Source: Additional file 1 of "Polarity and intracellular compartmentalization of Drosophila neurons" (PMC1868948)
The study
The authors use tagged marker proteins in Drosophila larval neurons, and live imaging of sensory neurons, to examine how axons, dendrites and cell bodies are organised.

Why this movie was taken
It is the live-imaging part, on microtubules. EB1-GFP (UAS-EB1-GFP driven throughout the nervous system by elav-Gal4) is filmed in the dorsal cluster of the peripheral nervous system, which includes dendritic arborization neurons, in a whole, live early second-instar larva under a coverslip. EB1 generally binds only growing microtubule plus ends, so the travel of a GFP dot can be used to infer microtubule orientation. Single panel, greyscale GFP fluorescence. Each frame is a single confocal section, one every 3.6 s; the printed clock runs from 0.0 to 536.4 s (about 9 min). The axon is labelled in the first frame. The paper's stills of the axon and of the dendrite of the same neuron come from different focal planes of this movie, so the focus changes. No scale bar is visible in the frames supplied; whether the view is oriented as in the paper's figure is not stated.

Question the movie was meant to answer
Do EB1-GFP dots move in the axon and dendrites, and in which direction relative to the cell body?

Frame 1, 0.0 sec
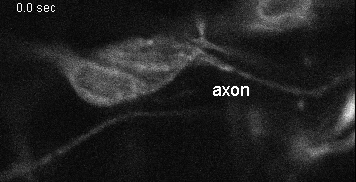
These are sensory neurons of the larval dorsal cluster, each with a cell body, an axon that carries signals toward the central nervous system, and dendrites. Microtubules support these processes and serve as tracks for motors: most kinesins walk toward plus ends and dynein toward minus ends, so microtubule orientation helps determine which cargo enters axon or dendrite. EB1 recognises the freshly added tubulin at a growing plus end and falls off as that lattice matures, so an EB1-GFP dot travels by tip growth rather than by being hauled along. Dots leaving the cell body would mean plus ends point outward; dots approaching it would mean they point inward. In other work, fly axons are mostly plus-end-out and mature dendrites mostly minus-end-out, the pattern this movie can test.

At the start, EB1-GFP fills the cytoplasm of two abutting cell bodies, probably as a largely unbound pool that partly hides individual tips. The labelled axon leaves the tapered end of the cluster, with a brighter stretch near its base that could be a growing tip or several overlapping ones. Other thin processes, some probably dendrites, lie nearby, but one optical section cannot assign each to its neuron. No direction of growth can be read yet.

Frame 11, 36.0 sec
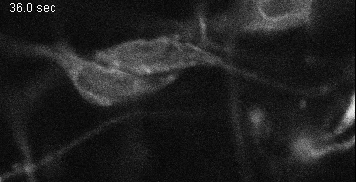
Microtubules in the upper cell body are growing toward the base of the axon. An EB1-GFP dot first distinct at about 7 s keeps its identity as it advances along that cell's lower edge to the tapered end by about 29 s, so this plus end points toward the exit, although this dot is not seen entering the axon. The lower cell may have a similar tip near its tapering end late in the interval, but its track is shorter.

In the labelled axon, several plus ends move away from the cell body. The brighter stretch near the base shifts outward over the first 25 s, and a separate, rounder dot far along the axon travels outward past its bend between about 4 and 36 s. A third, weaker spot moves into the axon base from about 22 s. They advance at similar steady rates while the axon itself stays put, which fits tip growth better than a change of focus and supports plus-end-out polarity, though over a short stretch of time. The far axon dims as other processes sharpen, because the focal plane is changing; this is not evidence that growth stopped. No dendritic dot can yet be followed.

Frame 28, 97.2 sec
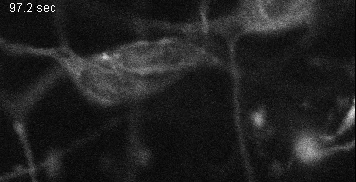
Microtubules are now growing toward the cell bodies in a process that is probably a dendrite. It seems to join the cluster at the end opposite the labelled axon, and from about 47 s an elongated EB1-GFP spot climbs it step by step, ending well closer to the cell bodies by 97 s. That inward growth implies plus ends facing the cell body (minus-end-out), the first dendritic evidence here. The link to the cluster is blurred, however, and a sloping process passing through the focal plane could mimic part of the motion.

In the upper cell body, another tip probably follows the earlier route: between about 47 and 65 s, a spot along the border with its neighbour advances toward the axonal end. Other tips run along the cell's opposite edge to the tapered end between about 43 and 80 s, so plus ends converge on the axon exit from both sides. By 97 s a bright focus stands out at the opposite, dendritic end, perhaps overlapping tips, but it has no readable direction.

The far dot in the labelled axon keeps moving outward until about 54 s, which adds to the case for plus-end-out polarity; the axon then drops out of focus. In a blurred process beside the large neighbouring cell, a small dot moves away from that cell between about 50 and 80 s, but the process cannot be identified.

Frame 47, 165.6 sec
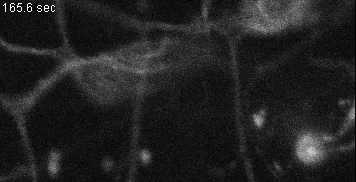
The clearest inward growth so far is in a process, probably a dendrite, that runs to the large neighbouring cell body. An EB1-GFP dot advances steadily along it toward that cell from about 108 to 155 s, reaching the crossing with a thin process and then becoming indistinct. If this is a dendrite, its plus end faces the cell body, giving a second and cleaner case of minus-end-out polarity. The dot changes place while the process stays put, so focus drift alone is unlikely.

In the upper cell body of the cluster, the bright focus resolves into several growing tips. One appears to run along the border toward the axonal end, while others seem to head toward the dendrite base or over the upper side, so cell-body microtubules are probably mixed in orientation. Shared nucleation is possible, but so are crossing tips.

The dots then fade as dendrite bases sharpen and the axonal end blurs, so fading does not show that growth stopped.

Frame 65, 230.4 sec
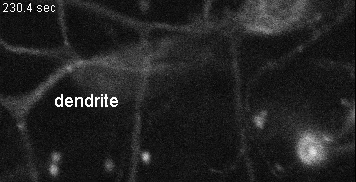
Microtubules in the dendrite grow mostly toward the cell body, but at least one grows the other way. The authors' caption now names as a dendrite the thick process leaving the cluster opposite the axon. One EB1-GFP dot, near the dendrite base at about 187 s, advances into the upper cell body by about 220 s, so this microtubule probably spans the boundary. At least two more follow it up the shaft, closely spaced, and in a side branch another dot climbs toward the branch point. Against this flow, a bright spot at the base around 169 s moves away from the cell body, meets the inward tips near 200 s and reaches the lower half of the shaft by about 223 s. Polarity is therefore mixed but mainly minus-end-out: dynein would carry most cargo outward here, while plus-end-directed kinesins would mostly return toward the cell body. Because the outward dot overlaps inward ones midway, its track is less certain than theirs.

In the cell body, a spot along the border still moves toward the axonal end. The dot heading for the large neighbouring cell passes the crossing and goes on toward that cell until about 200 s. A sharper dot also travels steadily down a sloping process below that cell, but without a known parent cell it cannot be assigned a polarity. The later dimming inside the cell bodies probably reflects focus.

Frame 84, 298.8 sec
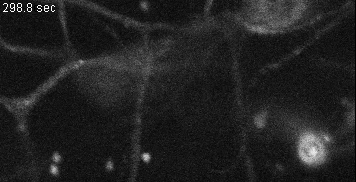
Microtubules in the labelled dendrite keep growing toward the cell body, and one tip can now be followed along most of the shaft. Its EB1-GFP dot lies partway up from the branch point at about 241 s and advances in similar steps to the dendrite base by about 288–299 s. A preceding dot, already near the base at 230 s, moves onto the cell body by about 277 s, and in the side branch a spot climbs toward the branch point until about 241 s. A tip with the opposite direction then appears: from about 280 s a dot moves from just inside the cell body toward the dendrite, reaching the base at about 299 s as the inward tip arrives there. It starts where the preceding inward dot had just stopped, so either a second tip took over at that spot or the first one turned round within the cell body. The steady advance of the tips while the shaft stays put fits continuous plus-end polymerization rather than focus drift or stop-and-go cargo transport.

In the sloping process below the large neighbouring cell, a second dot follows the earlier one along the same route and gains on it, because the earlier tip slows to less than half its former pace after about 270 s. Its microtubules probably share one orientation, but its identity remains unknown.

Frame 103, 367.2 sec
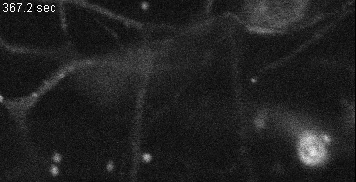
Microtubules in the labelled dendrite are growing in both directions at once, and one tip turns at the branch point into the shaft. The outward EB1-GFP dot at the dendrite base at 299 s moves steadily away from the cell body and is mid-shaft by about 346 s. A second dot meanwhile grows inward from near the branch point at a similar pace. They meet around 356 s and slip past each other along opposite edges of the shaft, as expected of tips on separate, antiparallel microtubules. Most tips still grow inward, but a minority of plus ends point outward. In other work, fly sensory dendrites are about 70% minus-end-out in early larvae and nearly uniform two days after hatching (PMC3570434), which could apply at this stage.

In the side branch, a single tip climbs along one margin into the junction by about 331 s, runs on to the corner where the second branch leaves, then bends sharply there at about 335–346 s and enters the shaft toward the cell body by 367 s. In other work, kinesin-2 on plus ends steers them along existing microtubules at branch points, which preserves minus-end-out polarity (PMC5940173); this turn resembles that, though the frames do not show what guides it.

In the sloping process, the trailing tip catches the slowed one by about 331 s. A dot then goes on more slowly near the visible end after 346 s, either because growth slows or because the process dips out of plane.

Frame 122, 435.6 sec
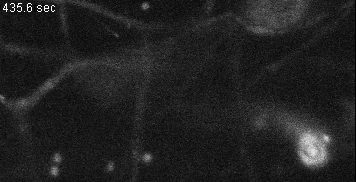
Microtubules in the labelled dendrite keep growing mostly toward the cell body, and another tip crosses the branch point, this time from the second branch. Its EB1-GFP dot enters along that branch from 367 s, reaches the junction around 403 s and continues to mid-shaft by about 436 s, advancing in similar steps. Both branches can therefore pass plus ends into the main shaft. A fainter tip climbs the side branch from about 400 s and is at the junction by about 436 s. Ahead of them, the tip that turned at the junction grows from the lower shaft at 367 s to the dendrite base by about 425 s.

The outward tip is still present. Around 378 s a broad, bright spot in the lower shaft separates into two as it passes that inward tip, and it reaches the edge of the junction by about 400 s, where overlap with the arriving tip hides its fate. It has thus grown the whole length of the shaft from the cell body. Polarity remains mixed but mainly minus-end-out.

In the unassigned sloping process, the earlier tip faintly continues past the visible end, so focus or bending better explains its apparent slowing. Another tip follows the same route from about 389 to 436 s, reinforcing shared orientation.

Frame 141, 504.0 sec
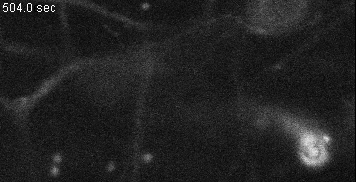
Both branches meeting at the junction now feed growing microtubules into the labelled dendrite's shaft. The faint side-branch tip that was at the junction at 436 s moves into the lower shaft by about 454 s. Behind it, a bright, elongated EB1-GFP spot approaches along the second branch while a fainter dot climbs the side branch from 436 s; by about 457 s both are near the junction, where they merge into one broad bright patch around 468 s. The patch emerges into the lower shaft by about 482 s and advances in nearly equal steps to mid-shaft by 504 s. It lengthens on the way, so it probably holds more than one tip, and overlap hides which branch each came from. Another tip follows along the second branch, reaching the junction by 504 s.

Ahead of them, the tip that was mid-shaft at 436 s nears the dendrite base by about 482 s, then becomes indistinct. I see no clear outward tip now, so polarity still looks mixed but mainly minus-end-out.

In the unassigned sloping process, another tip probably takes the usual route between about 482 and 504 s. The labelled axon remains out of focus, so its earlier outward tips cannot be rechecked.

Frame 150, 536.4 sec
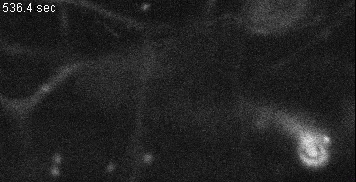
Microtubules in the labelled dendrite are still growing toward the cell body as the recording ends. The second-branch tip that reached the junction at 504 s enters the shaft, and its EB1-GFP dot advances to mid-shaft by 536 s. It perhaps slows briefly around 515–525 s, but the difference is close to positional uncertainty. This is a clear passage from junction to shaft, confirming that plus ends can continue through the branch point. Ahead of it, the mid-shaft patch resolves into two spots side by side around 508–518 s, so at least two tips had probably merged at the junction; they then blur as they move toward the dendrite base. Another spot may be entering along the second branch.

In the unassigned sloping process, the tip fades near the visible end by about 525 s, from loss of focus or of EB1 binding.

Over the movie, EB1-GFP dots move repeatedly inward in this dendrite, with at least two outward exceptions that start at its base or just inside the cell body, so its microtubules are mixed but mainly minus-end-out. In the axon every dot that can be followed moves outward, consistent with plus-end-out polarity, but only during the first minute, before focus is lost.

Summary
Sensory neurons of the larval dorsal cluster maintain oriented microtubules on which motors sort cargo. EB1-GFP marks growing plus ends, so each moving dot reports one microtubule's orientation. In the first minute, tips in the upper cell body grew toward the axonal exit, and separate dots near the base and far along the labelled axon moved outward before the axon left focus. By 97 s, a bright focus lay near the dendritic end of that cell body; it then resolved into several tips growing in different directions. From about 187 s, tips in the labelled dendrite grew repeatedly toward the cell body, and one was followed along most of the shaft from 241 to 299 s. Two tips grew the other way: one from the dendrite base (169–223 s), and one from just inside the cell body down the whole shaft (about 280–400 s), passing inward tips near 299, 356 and 378 s. From about 331 s onward, tips from both branches passed through the junction and up the shaft until 536 s. Plus-end growth was thus sustained, with mixed but mainly minus-end-out dendritic polarity.

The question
The movie answers this fairly well for the dendrite: EB1-GFP dots move, mostly toward the cell body. At least eight inward tips can be followed against two outward ones. The best inward evidence is 241–299 s, 331–425 s and 504–536 s; the best outward evidence is 280–400 s, while the 169–223 s track is less certain because it crosses inward tips. In other work, fly sensory dendrites are about 70% minus-end-out in early larvae and almost uniform two days after hatching (PMC3570434), so a minority of outward tips fits this age. In the axon the evidence is brief but consistent: all dots that can be followed move away from the cell body (0–54 s), as plus-end-out polarity predicts. Axon and dendrite were not compared simultaneously, and a single optical section misses tips above or below it.

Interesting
First, inward growth continues through a dendritic branch point from both branches. One side-branch tip runs along the junction's margin and turns sharply into the shaft toward the cell body (331–367 s). Kinesin-2 is known to steer plus ends at such junctions (PMC5940173), but nothing here reports the guide. Filming the same junctions after kinesin-2 or Apc loss would show whether tips then turn outward.

Second, the clearest outward tip starts in the cell body at about 280 s, where an inward tip had just stopped, and enters the dendrite. In class I sensory neurons, only about a quarter of cell-body tips that reach a dendrite's entrance go in (PMC7394546), so this may be such an escape. It could also be local nucleation or, less likely, the arriving tip turning back. The outward movement is sure; its origin is not. Faster imaging with a lattice label would test origin, and following the neuron at older stages would show whether such tips become rarer.

Third, the focus near the dendritic end of the upper cell body (97 s) later yields several tips. It may be a nucleation site such as the somatic Golgi, from which microtubules grow in these neurons (PMC7394546), but crossing tips are also plausible. Co-imaging gamma-tubulin with a Golgi marker, and regrowth after microtubule depolymerization, would distinguish these.

